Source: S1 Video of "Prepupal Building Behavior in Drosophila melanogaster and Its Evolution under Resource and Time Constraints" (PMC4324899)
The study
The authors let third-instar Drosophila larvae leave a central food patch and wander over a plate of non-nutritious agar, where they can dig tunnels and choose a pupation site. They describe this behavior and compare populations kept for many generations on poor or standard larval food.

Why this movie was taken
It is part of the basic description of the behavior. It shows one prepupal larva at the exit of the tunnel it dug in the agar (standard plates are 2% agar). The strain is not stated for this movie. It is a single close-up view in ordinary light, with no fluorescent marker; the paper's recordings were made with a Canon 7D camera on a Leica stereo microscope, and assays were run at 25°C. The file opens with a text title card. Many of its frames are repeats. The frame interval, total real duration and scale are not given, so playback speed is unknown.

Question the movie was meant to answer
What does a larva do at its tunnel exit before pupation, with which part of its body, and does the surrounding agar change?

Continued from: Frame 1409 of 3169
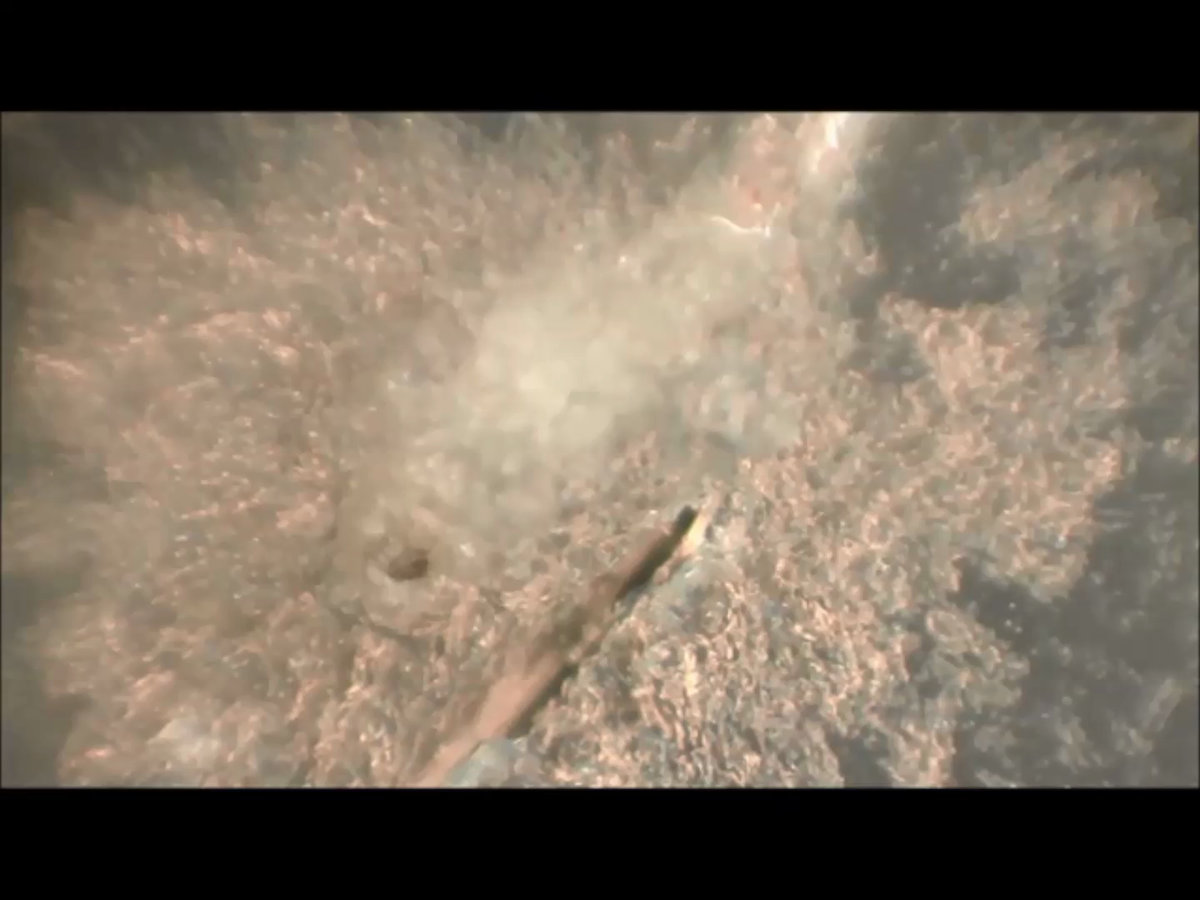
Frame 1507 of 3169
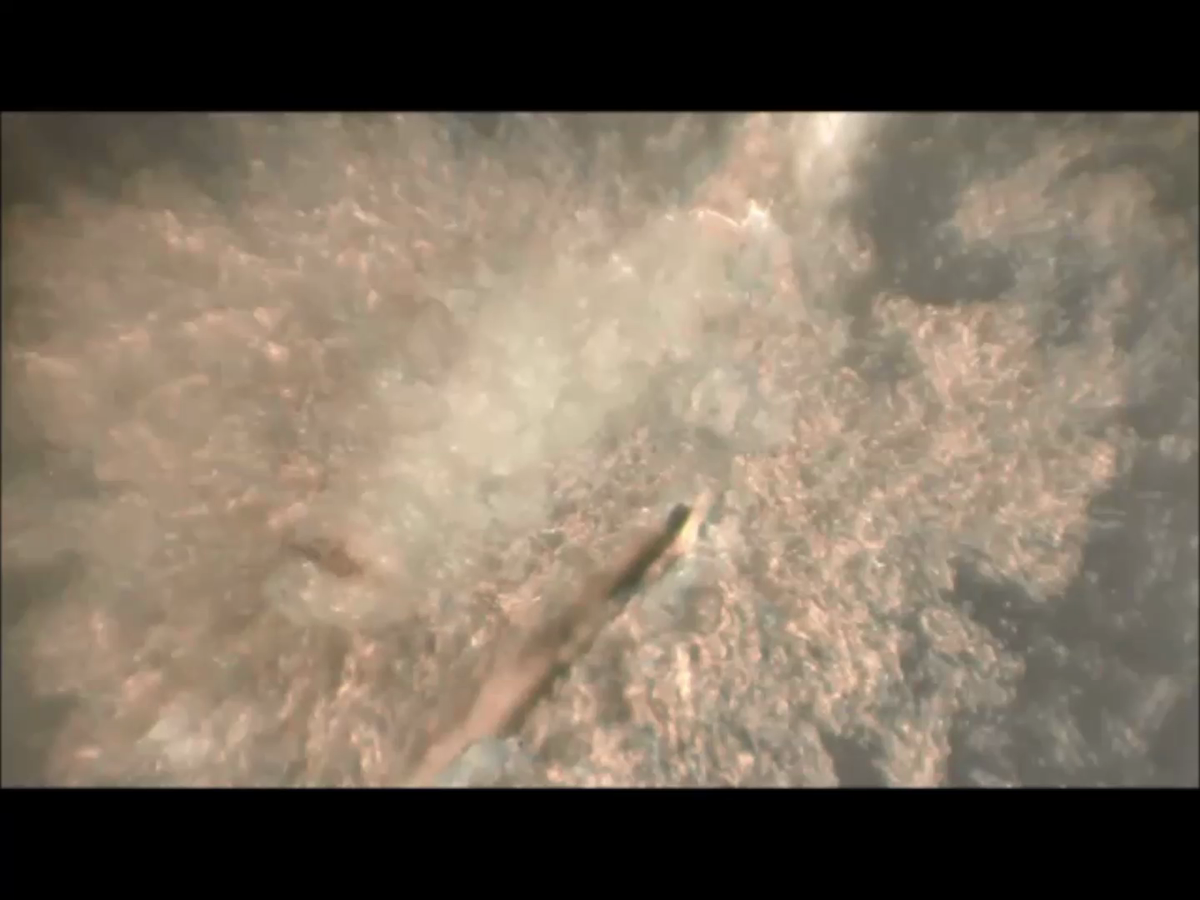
The larva starts another work stroke from the shortened posture, again lengthening its front half while the rear stays by the tunnel. The head first creeps out past the slit side, the mouthparts fading as it goes, then pushes farther from the tunnel as the trunk narrows. At full reach the dark structure separates into two patches, probably the hooks in front and the pharyngeal plates behind, as expected when the hooks protract. The mouthparts then swing toward the far flank and are drawn partway back, while the trunk stays long. This recovery is therefore mostly head bending and mouthpart retraction, unlike the larger trunk shortening before it.

A pale, soft-looking lobe now bulges beside the hooks on the slit side, probably the front segment, although pushed-up agar is possible. It covers the site of the curved line, which faded as the head advanced; that line may have been the head's own margin, which weakens the groove reading. Nearby agar shows no clear lasting change.

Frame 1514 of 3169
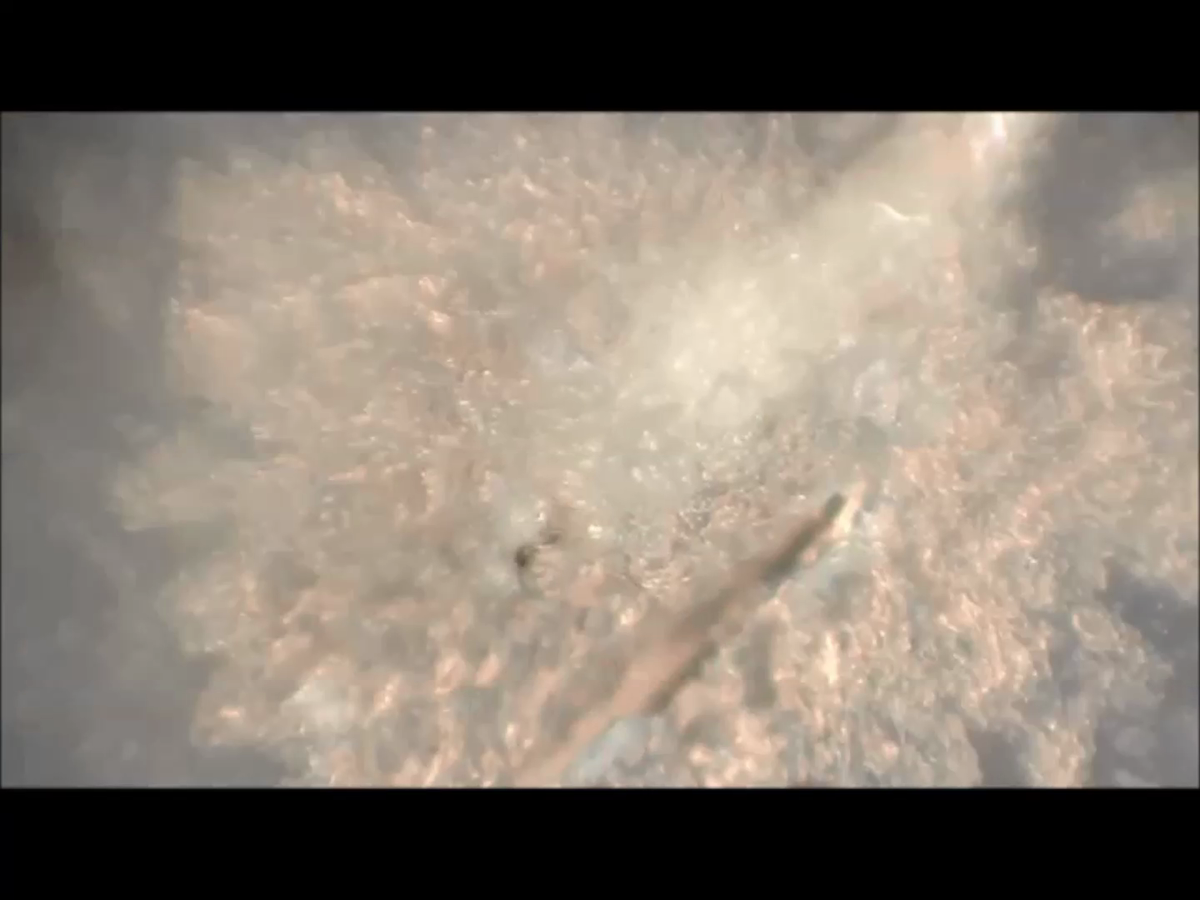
The larva still works head first from the tunnel, but its head is now less extended. The mouthparts lie nearer the trunk and slit, and their long profile has become a small, dark, hooked shape, probably the mouth hooks retracted or angled down toward the agar. The slit, trunk and surrounding agar all jump together, so this is a camera cut or plate movement. The retraction itself cannot be timed, and it says nothing about rear-end slip.

The new view shows the limit of the disturbed agar: a broad rough patch surrounds the working end and gives way to smoother gel beyond the head. Its extent roughly matches the arc the head has swept, so repeated scraping from an anchored rear probably made it. This is better indirect evidence for agar change than the earlier spot or line, but the patch already existed and was not seen forming. Earlier digging could also have made it.

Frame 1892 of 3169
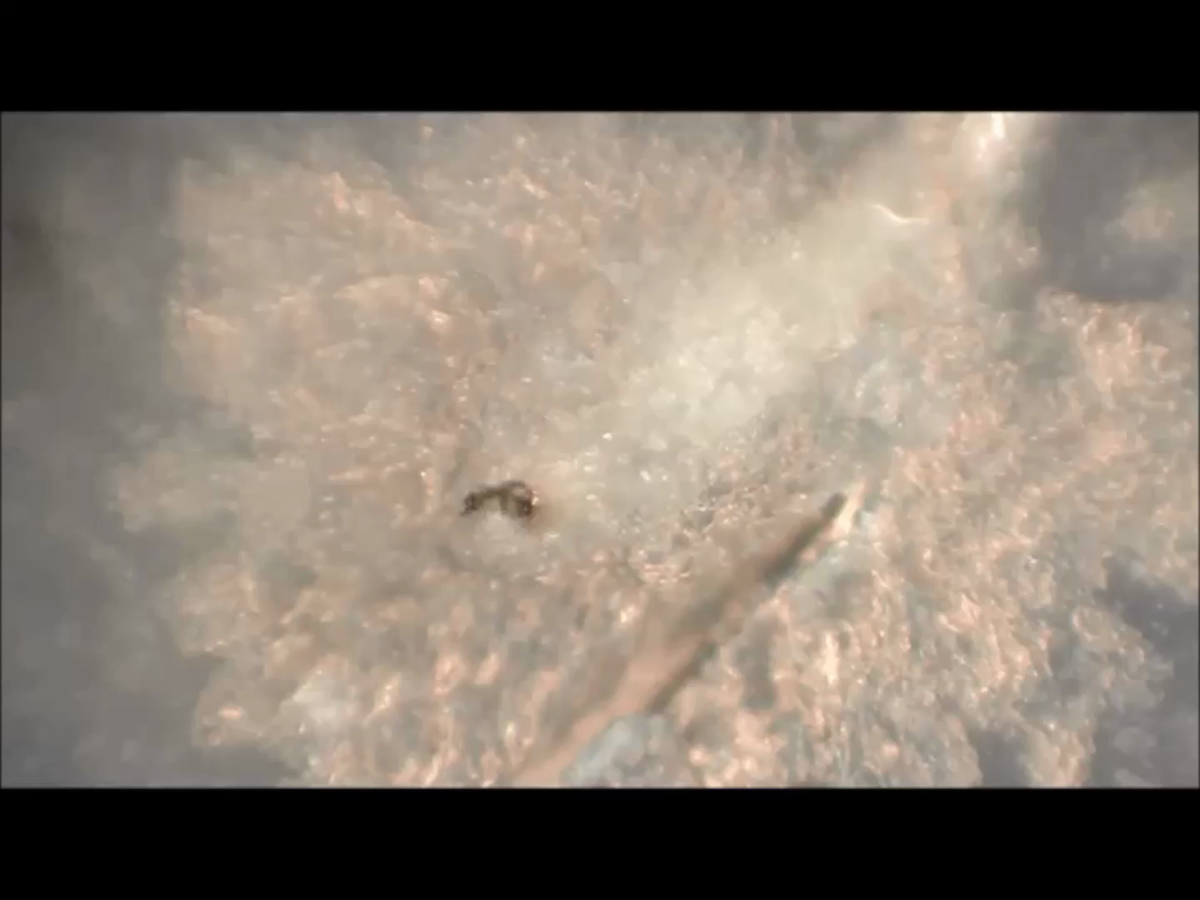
The larva shifts to shorter, repeated strokes close to the tunnel, as if working loosened agar rather than reaching for new surface. It first draws the mouthparts back toward the trunk, pushes them out toward the far flank, pulls them in again, and ends in another extension. The trunk lengthens and shortens modestly with each cycle while the rear stays by the tunnel, so body-wall muscles probably supply much of the stroke and mouthpart muscles the finer movement. At the end the dark structure is sharp and arched, probably hooks and pharyngeal plates seen together.

The authors now label "Mushy paste" beside the front trunk, where the agar is finely granular and glistening. This fits gel shredded by the hooks and mixed with its own released water, perhaps also with oral fluid, though no secretion is visible. Pulling such paste inward could coat the body and begin embedding. However, the paste was already there and no clump can be followed toward the tunnel, so its production and transport remain inferred.

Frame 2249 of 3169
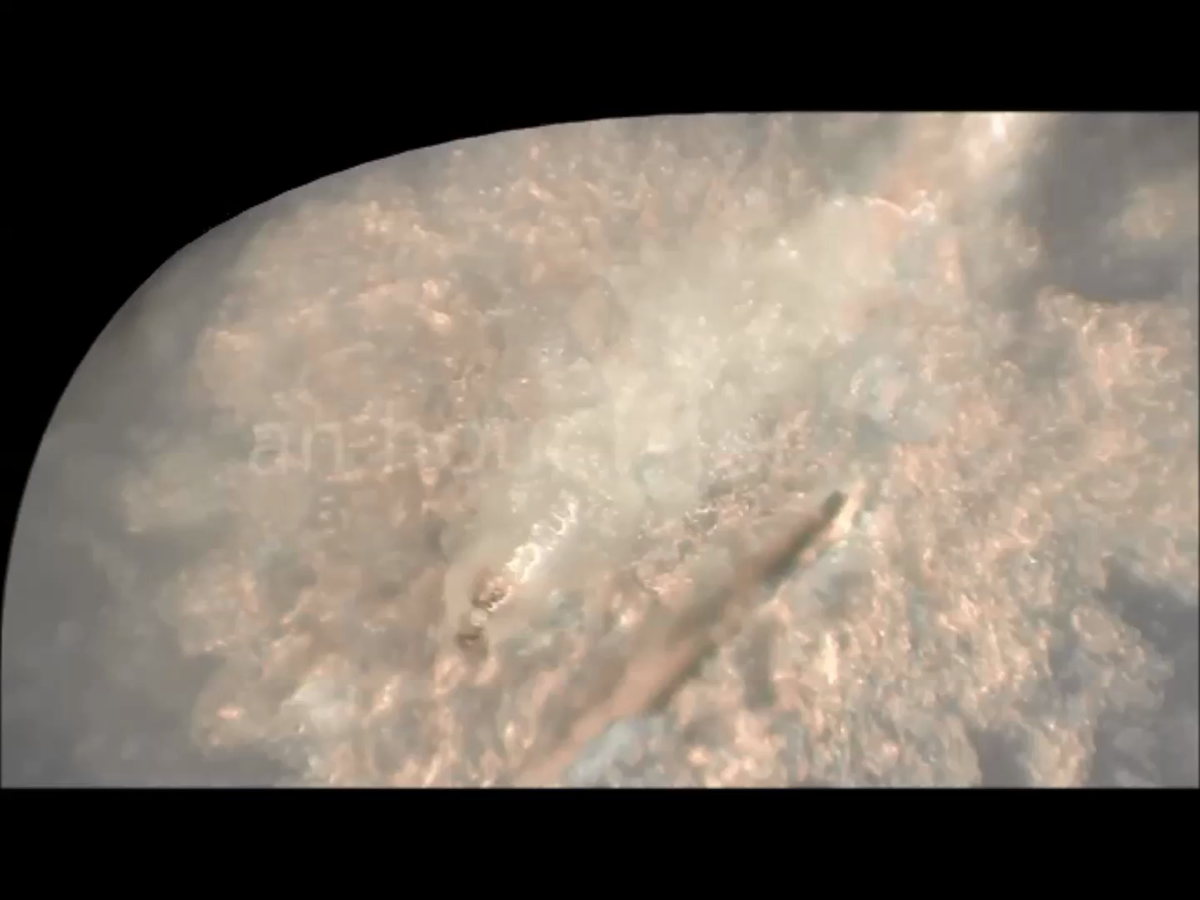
The larva keeps working the agar close to its tunnel, now mostly toward the slit side of its reach. It draws the mouthparts back, extends them past the paste, pulls back to a shorter trunk, and then makes a second, slightly longer extension. On that last reach the front trunk narrows and glistens, probably because wet cuticle is stretched, and the dark mouthparts split into two patches, as in earlier protraction. Between reaches they turn pale and blurred, perhaps covered by paste or folded into the head.

A glassy, translucent patch appears beside the head on its slit side during each extension and is gone between them. The head probably pushes wet paste or a film of fluid aside, which then settles back, although a fold of clear cuticle could look alike. A bright curved line at the tunnel end breaks into specks on both extensions and returns on retraction. It is probably a fluid film shifting as the rear body moves a little, so the rear may be a yielding anchor rather than a fixed one.

The outer limit of the rough agar does not advance, and no paste is carried visibly toward the tunnel. The larva is still active, with no sign of pupariation. The emerging caption seems to announce a jump of an hour, so the next scene will not be continuous with this one.

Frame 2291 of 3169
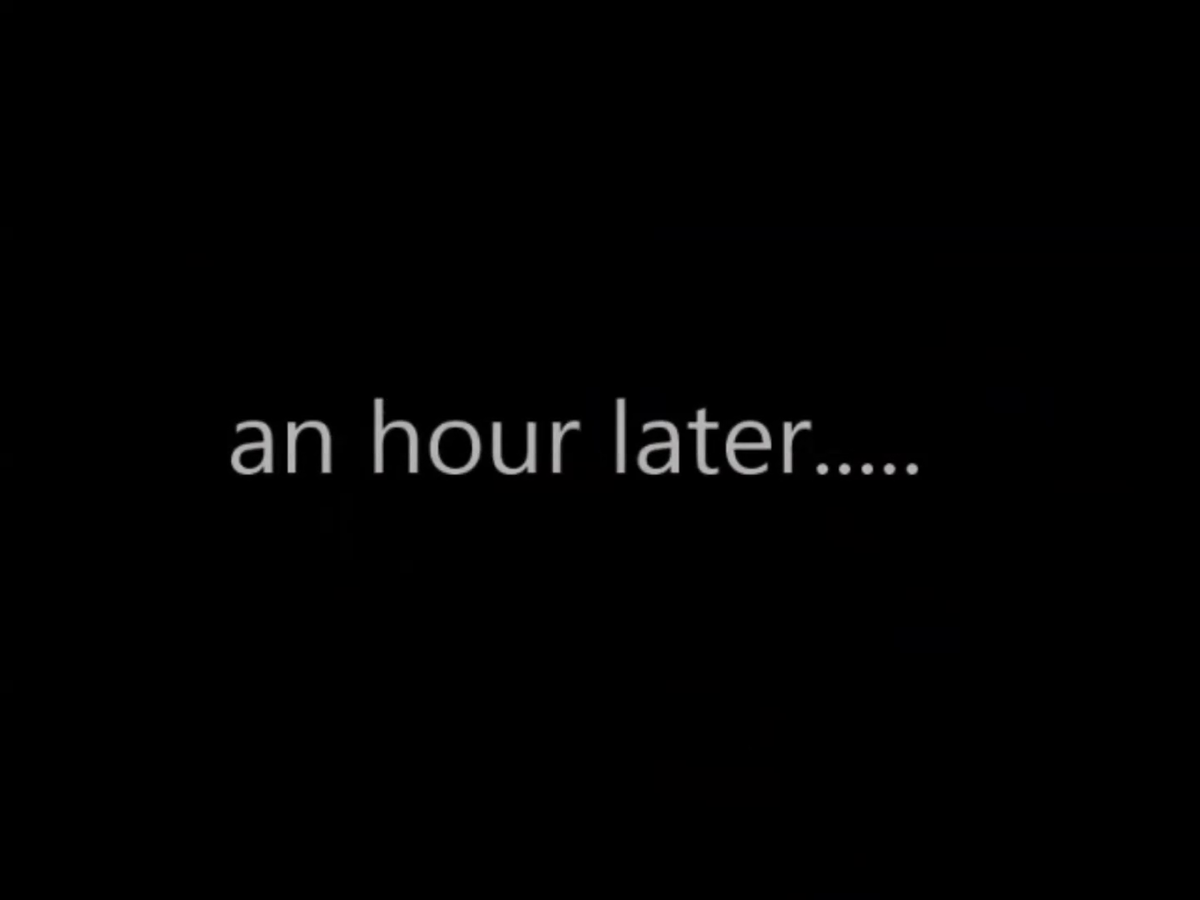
The larva is still working when it is last seen. Its mouthparts swing from full reach toward the slit side and come closer together again, while the slit and surrounding gel stay put. This is probably one more bending stroke of the front segments with the hooks partly withdrawn, so the scene ends during activity and not at a natural stop.

The authors' card, "an hour later.....", then replaces the larva, and nothing that happens during that hour is shown. An hour allows many scraping strokes, even though the hooks' net effect on the gel was hard to see in the short 4x clip. In other work, immobilisation and body shortening at pupariation can also occur within such a time. The next view can therefore test whether the larva still scrapes, has retreated into the tunnel, or has become embedded in paste, but it cannot show how or when any difference arose.

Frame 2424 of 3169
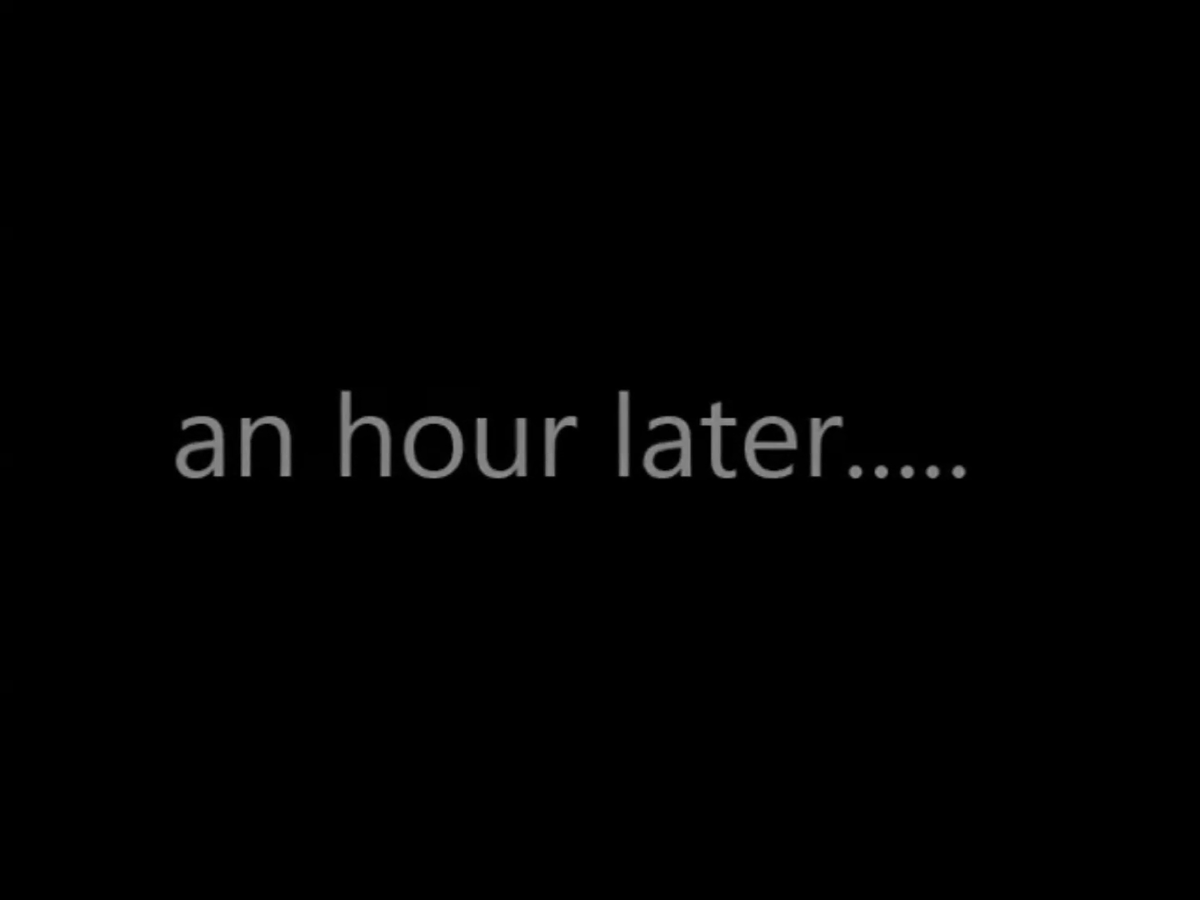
The larva stays out of sight for the whole interval, because only the authors' "an hour later....." card is shown, and it is now fading. Nothing new is learned about the animal or the agar: scraping, rest, retreat into the tunnel and the start of pupariation all remain possible during the unseen hour.

The last known state is still an active larva scraping with its head end, its rear near the tunnel, beside a patch of rough agar and paste. When the scene returns, a wider rough patch or paste lying over the body would support continued scraping and embedding. A still, shortened body, perhaps with everted anterior spiracles, would instead suggest that pupariation has begun. Both could be true, since embedding probably comes just before immobilisation. A changed camera view could also alter the apparent extent of the paste, so comparison will need a shared landmark such as the slit.

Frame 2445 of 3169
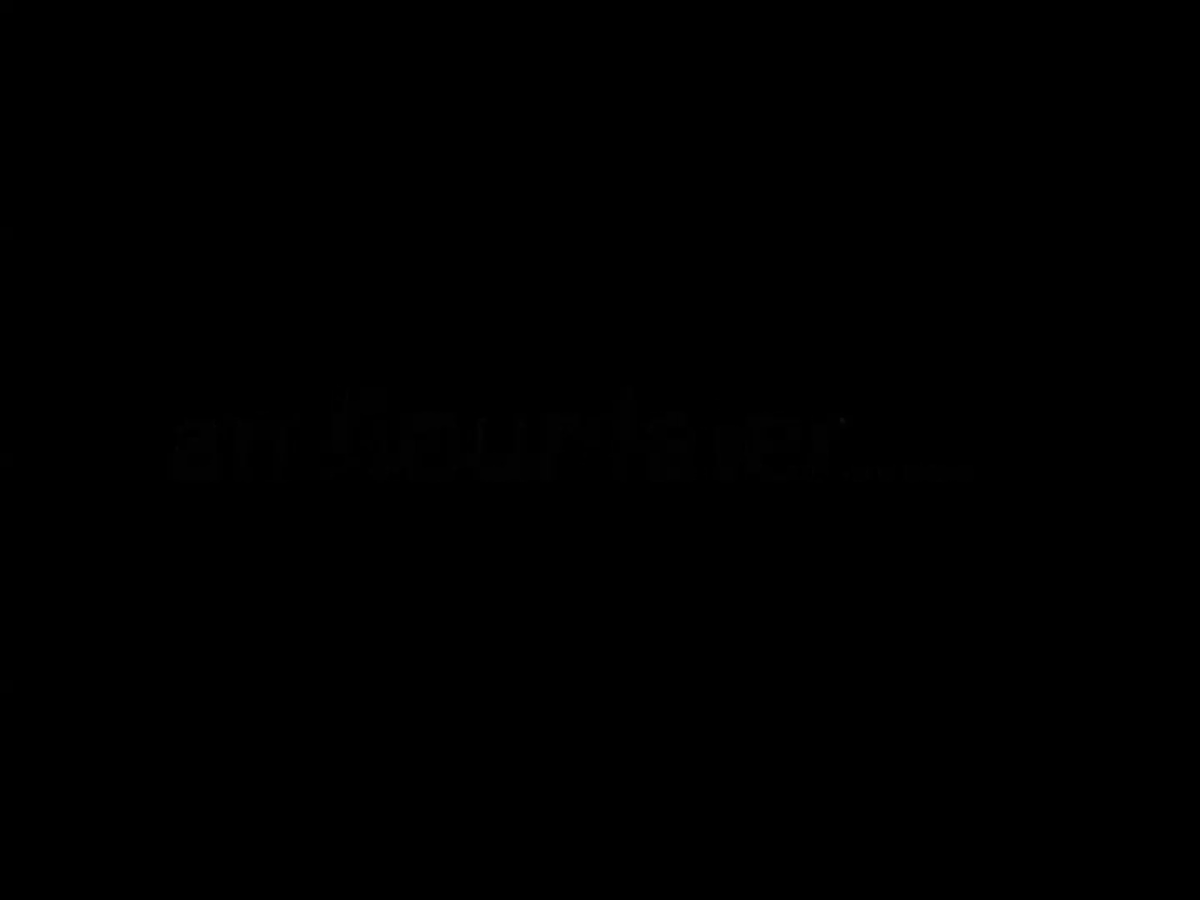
The larva remains unseen, so its state after the hour is still unknown: the authors' card only fades to black, and no part of the body or the agar appears. This interval therefore neither supports nor weakens continued scraping, embedding in paste, retreat into the tunnel or the start of pupariation.

The last direct evidence is still an actively scraping larva with its rear near the tunnel. When it returns, movement will be the most useful first test. Reaching strokes of the head would mean that its body-wall and mouthpart muscles are still driving the work, and that pupariation has not yet immobilised it. Stillness alone would be less decisive, because a larva can also pause between bouts, so it would need support from a shortened body or everted anterior spiracles.

